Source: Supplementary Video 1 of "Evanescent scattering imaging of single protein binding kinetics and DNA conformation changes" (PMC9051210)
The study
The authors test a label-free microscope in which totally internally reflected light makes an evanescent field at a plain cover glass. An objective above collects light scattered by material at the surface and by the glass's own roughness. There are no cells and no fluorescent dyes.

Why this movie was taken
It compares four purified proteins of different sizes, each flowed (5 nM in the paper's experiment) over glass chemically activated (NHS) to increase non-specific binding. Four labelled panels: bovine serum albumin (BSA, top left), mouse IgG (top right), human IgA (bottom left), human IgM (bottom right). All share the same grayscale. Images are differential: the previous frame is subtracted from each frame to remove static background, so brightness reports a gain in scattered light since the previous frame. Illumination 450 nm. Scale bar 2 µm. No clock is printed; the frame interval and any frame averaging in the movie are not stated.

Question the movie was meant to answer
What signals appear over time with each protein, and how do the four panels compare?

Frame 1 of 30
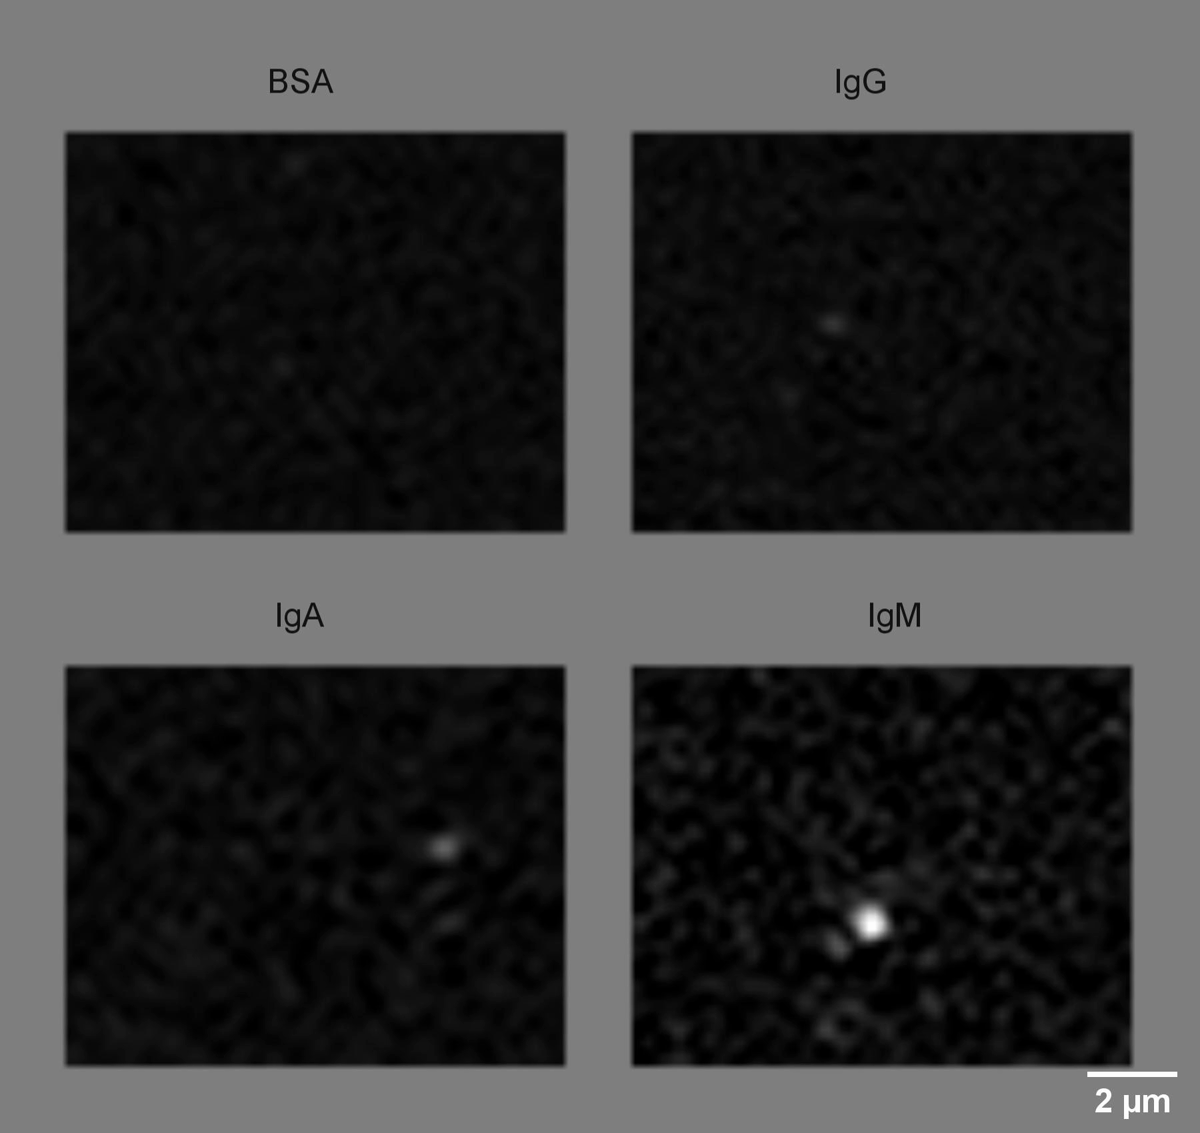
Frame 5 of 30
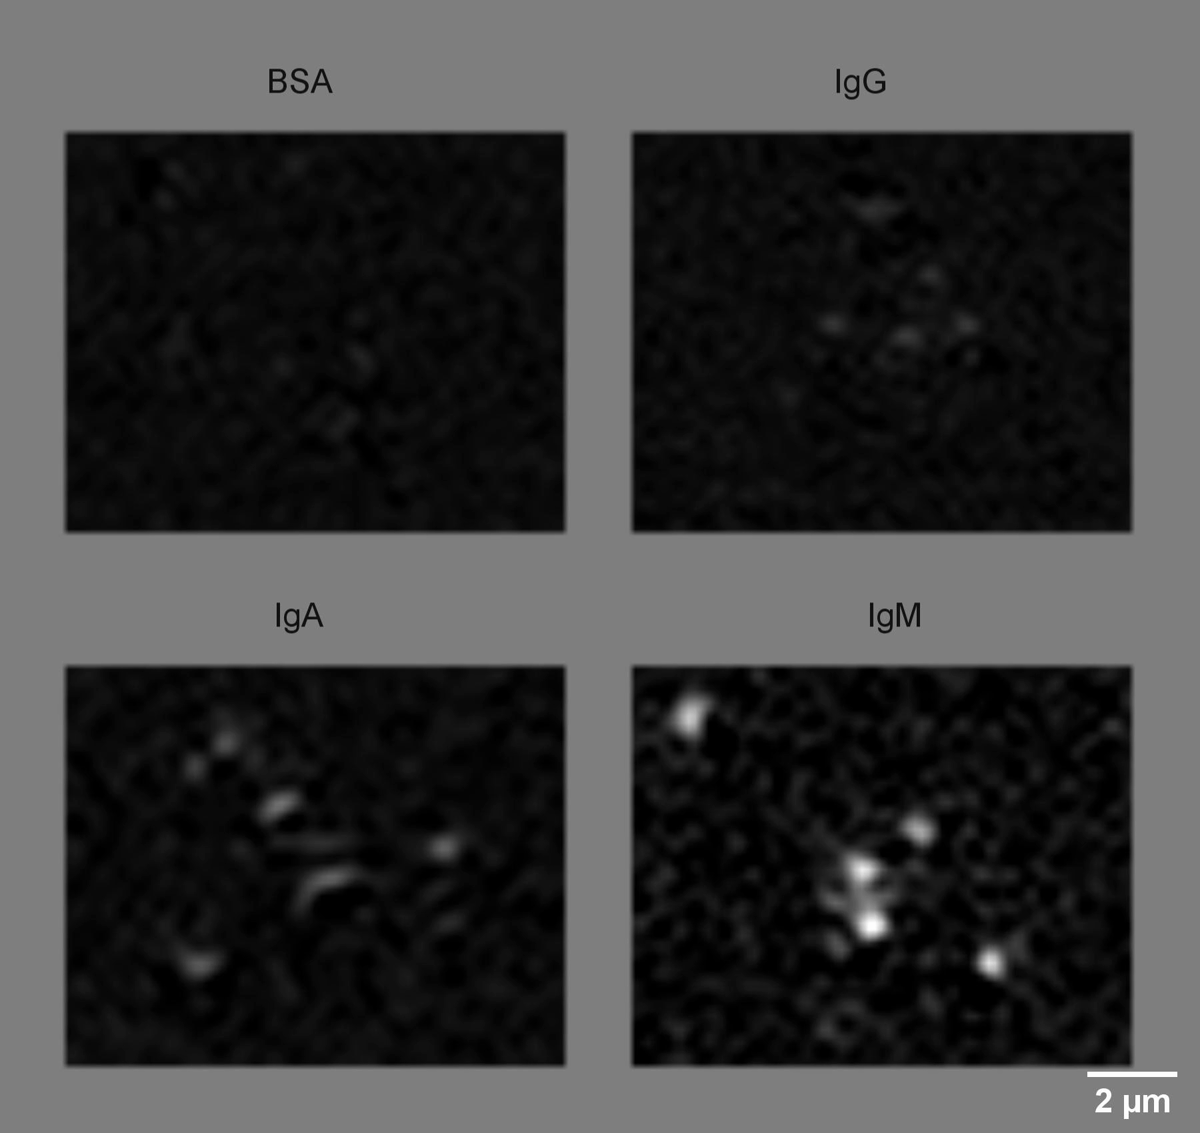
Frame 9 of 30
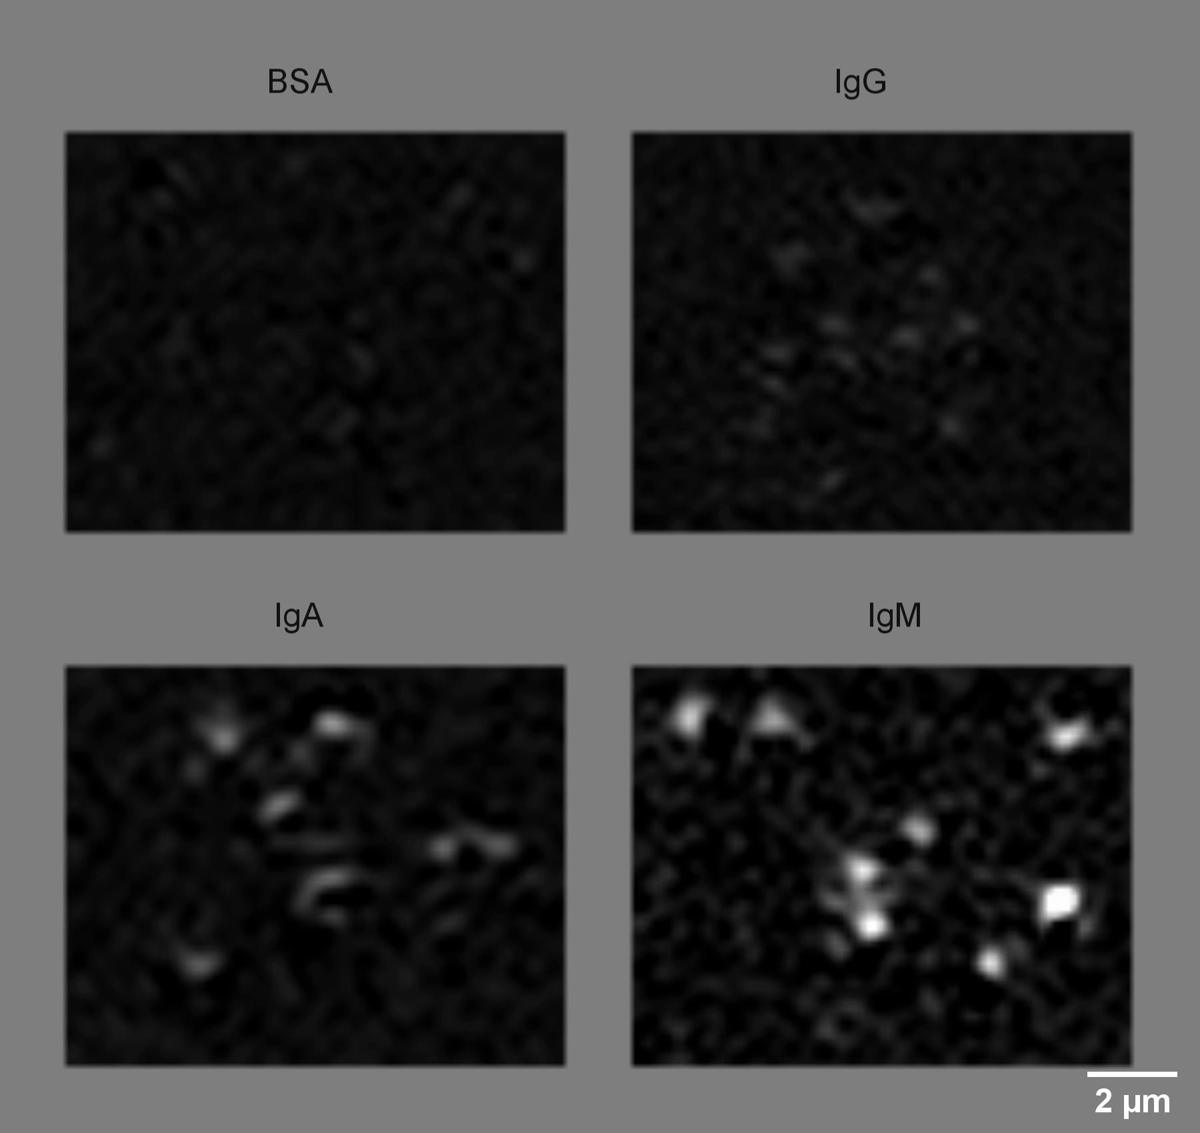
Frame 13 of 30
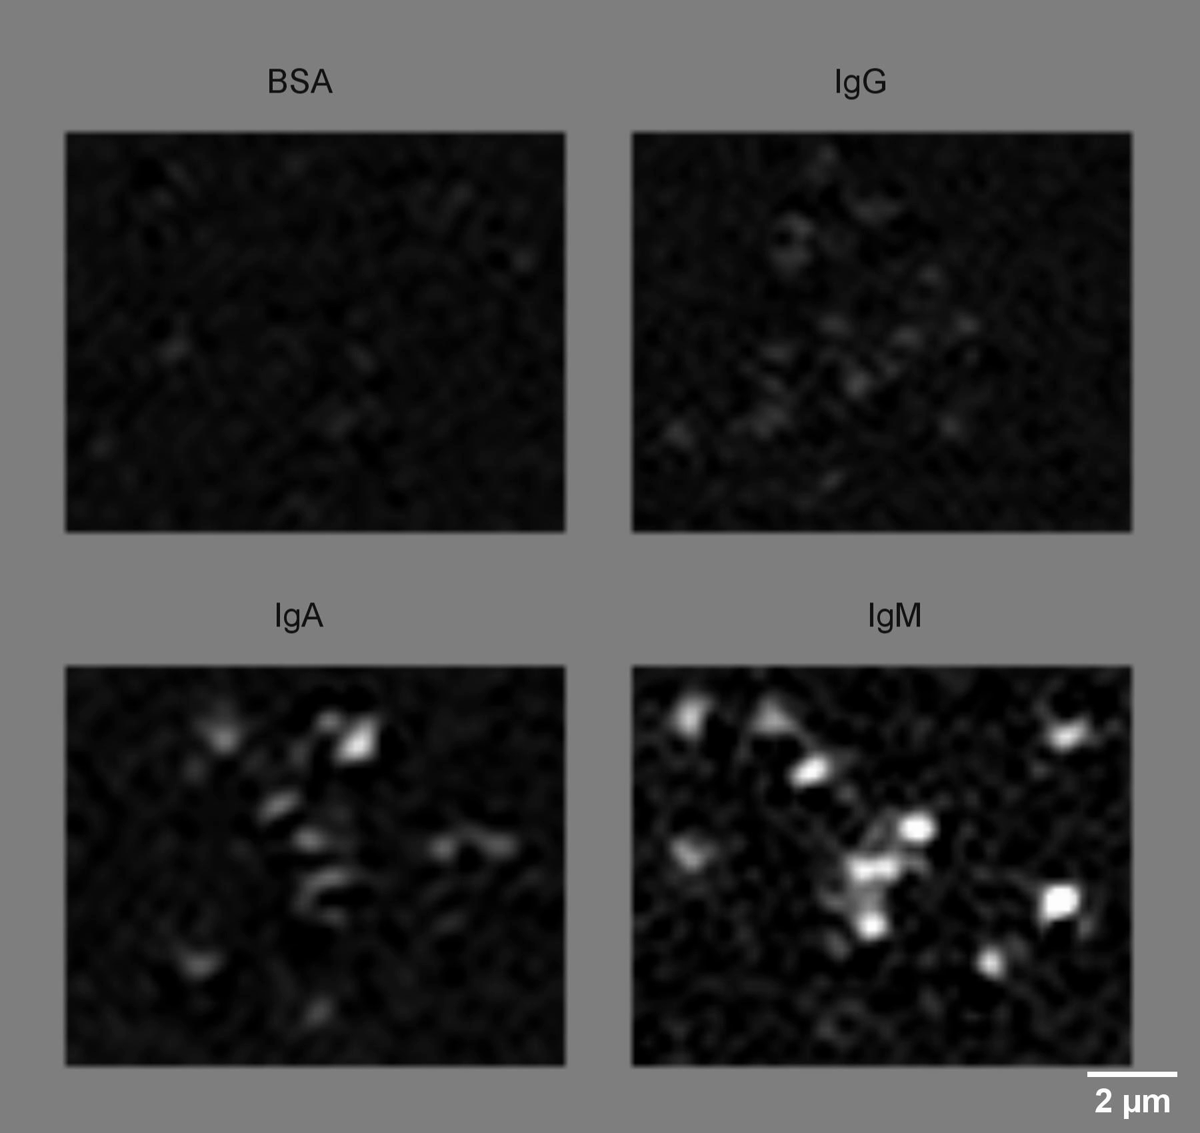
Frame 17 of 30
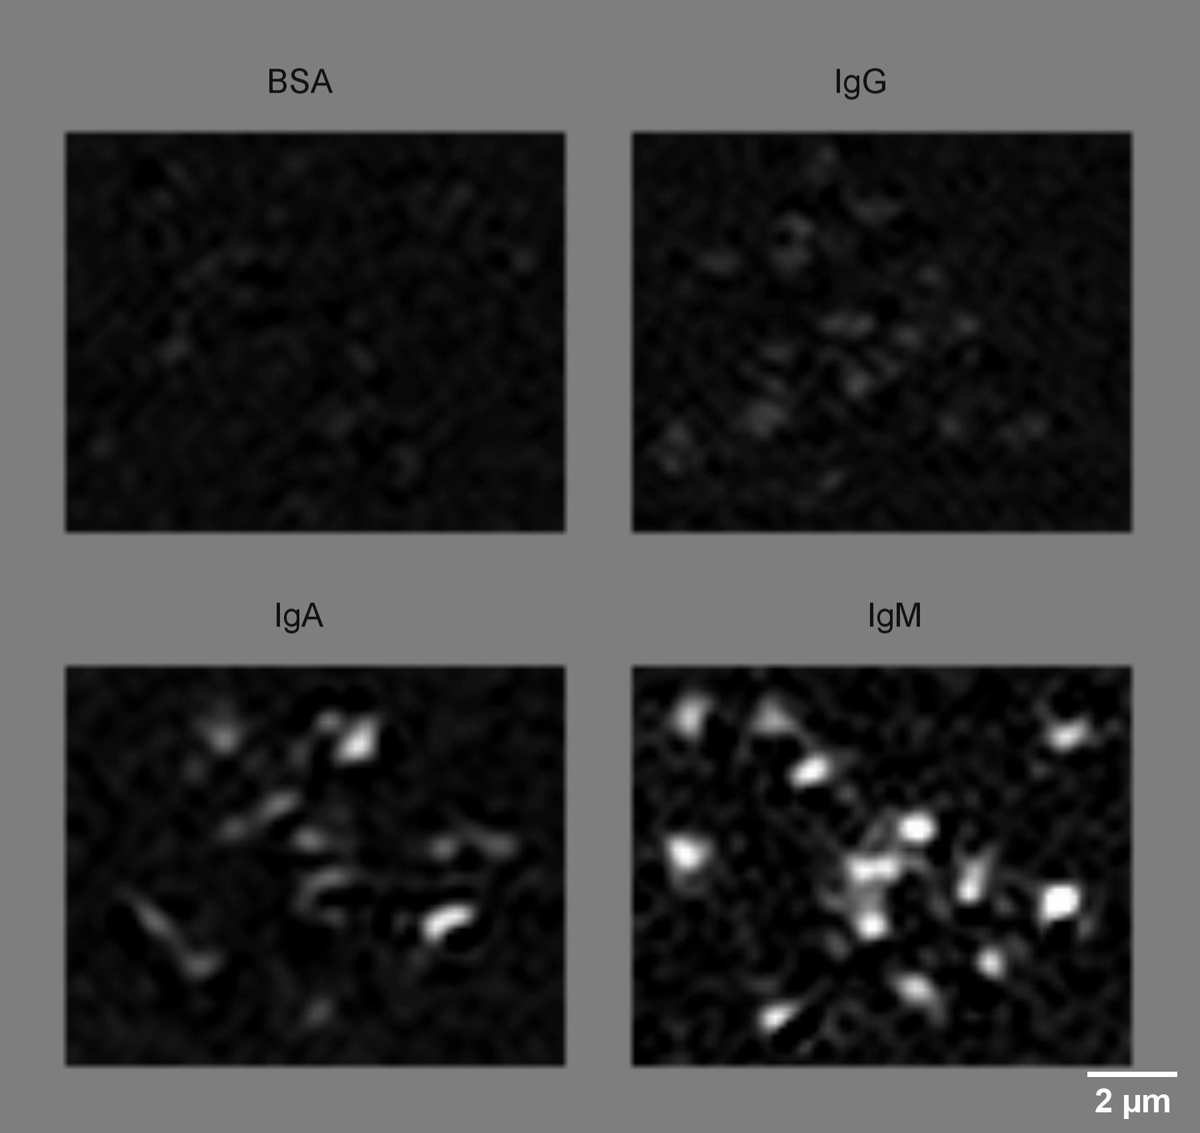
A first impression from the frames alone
Background grain also rises with protein size, IgM being grainiest. Away from any spot, IgM glass is already clearly grainier than the other panels in frame 1, IgA is slightly grainier, and IgG and BSA are smoothest, although all share one grayscale. That grain then stays frozen. Ordinary photon noise should not depend on the protein if illumination and averaging were equal. The grain could come from many IgM molecules diffusing through the evanescent field or landing below the event threshold, which would be a collective mass signal. It could also mean that the IgM recording used different averaging, illumination or rougher glass, in which case part of the spot-brightness ratio would not be due to mass. The notes only called IgM's grain a reason for caution.

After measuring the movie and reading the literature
Grainier IgM panel probably comes from skipped averaging
In the one recording shown per protein, empty glass in the IgM panel is about three times grainier than in the BSA panel, which is the amount expected because the authors averaged ten camera exposures for BSA but none for IgM, while a smaller excess in the IgA panel remains unexplained.

A protein landing on glass adds a step of scattered light, seen as a spot after subtracting the previous frame. Empty glass should then show only photon noise, which depends on light collected and averaging time, not on the protein in the water. The first reader saw that the grain nevertheless rises with protein size.

Tests that would settle the cause cannot be run here: there are no raw data, no pre-injection buffer differences, no equal-averaging reprocessing and no concentration series. There is one panel per protein.

What is seen: the grain does rise. With clipping allowed for, frame-1 SD is 3.4, 3.8, 5.4 and 10.2 grey levels for BSA, IgG, IgA and IgM; ratios to BSA are 1.12, 1.59 and 3.00, with IgM's 95% interval 2.83-3.22. The grain stays fixed: frames 1 and 30 correlate at 0.86-0.98 where no event fell. In four of four panels, pixels change near the new spot and almost nowhere beyond 1.7 um. The movie is a cumulative montage, so each panel holds one noise sample and the freezing says nothing about diffusion.

Likely cause for IgM: the Fig. 2 legend says BSA, IgG and IgA were averaged over 50 ms and IgM not at all, at 5 ms exposure. Shot noise predicts 3.16; the authors' bare glass, without protein, gives about 3.0. Both fit the measurement and no extra protein signal is needed. That the video used these settings is inferred from its role as companion to Fig. 2 and from one matching BSA image; the other three proteins' first images did not match frame 1, and the video description gives no settings.

Against a complete explanation: IgA is 1.59 times grainier than BSA, interval 1.49-1.75, though both are listed at 50 ms. Selected glass brightness allows only 1.15, enough for IgG but not for IgA. Methods mentions 20 ms averaging, which would give 1.58, but that is an after-the-fact guess. So one of the larger-protein panels is explained well, one is within glass variation, and one is open.

In Supplementary Video 2, live IgM was grainier than the smaller Tg in only 12 of 50 frames, a weak control because its averaging is unstated.

The reader's averaging alternative is supported for IgM; a collective mass signal is unneeded, though a contribution of about 2% of an IgM spot is not excluded. Averaging should not alter lasting step heights, and spot sizes are near published values, so the spot-brightness ratio is not undermined by this. Diffusing protein raising background is known in mass photometry. This is mainly a processing and display artefact.

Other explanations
1) Collective scattering by diffusing or sub-threshold IgM, about 4% as the main cause. For: diffusing species raise background in mass photometry; my rough estimate of about 0.3 molecule per Airy disc in the evanescent layer at 5 nM does not rule out a contribution; grain order follows mass in 4 of 4 panels. Against: IgM against 3.0 x BSA is 1.00 (0.94-1.07) and against 3.16 x BSA 0.95 (0.90-1.02), so no excess is needed; the upper limit is about 4 grey levels, roughly 2% of a typical IgM spot. Video 2 shows no IgM excess over Tg. The frozen pattern is evidence neither way.
2) Rougher glass or stronger light on the IgM chip, about 5% as the main cause. Unselected regions range from roughly 450 to 1600 (Supp. Fig. 3b), a shot-noise range of at most about 1.9x; selected regions (600-800) 1.15x. Same 60 kW/cm2 and 5 ms stated. It cannot give 3x alone.
3) Display scaling or clipping, about 1%: common zero, spot peaks near published values, and clipping hides IgM grain.
4) IgA excess: undecided between 20 ms averaging, brighter glass, drift, wide fringes of a bright event, and a real protein contribution.

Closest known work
PMC9051210 (source, opened): same data; gives the unequal averaging and no-protein noise curve, but does not remark on Video 1's grain.
PMC11342371 (opened, passages; mass photometry on PEG-nanopatterned glass): nearest independent paper. Same: integration suppresses shot-noise background; diffusing species raise it, about 15 to 30 kDa equivalent. Differs: interferometric reflection, passivated glass, about 1 uM against 5 nM.
PMC9523780 (opened, passages): plasmonic scattering, same frame subtraction, blank PBS noise level; no comparison of grain across proteins.
PMC8289281, PMC12875028: search openings only, not opened.
Left as new: only the measured grain ratios of this display and the unexplained IgA excess; no new biology.

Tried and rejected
Raw SD without clipping correction (IgM only about 2.6x BSA). Frozen grain as a bound protein layer: rejected, since distant pixels do not update in 4 of 4 panels. Grain growing with coverage: event-free SD rises slightly in all four (BSA 3.33 to 3.73, IgG 3.87 to 4.17, IgA 5.55 to 5.77, IgM 10.16 to 10.65), possibly spillover from event patches. Panels' frame-1 grain is weakly correlated (0.02-0.24) without a clear cause; shared panel-edge effects are possible. Panel-edge finding in Video 2 failed, so hand-set crops were used. Fig. 2 grain was not measured because figure pixels were not available to scripts. My first wording, that the leftover was about 2.5 grey levels, is replaced by the bootstrap limit.

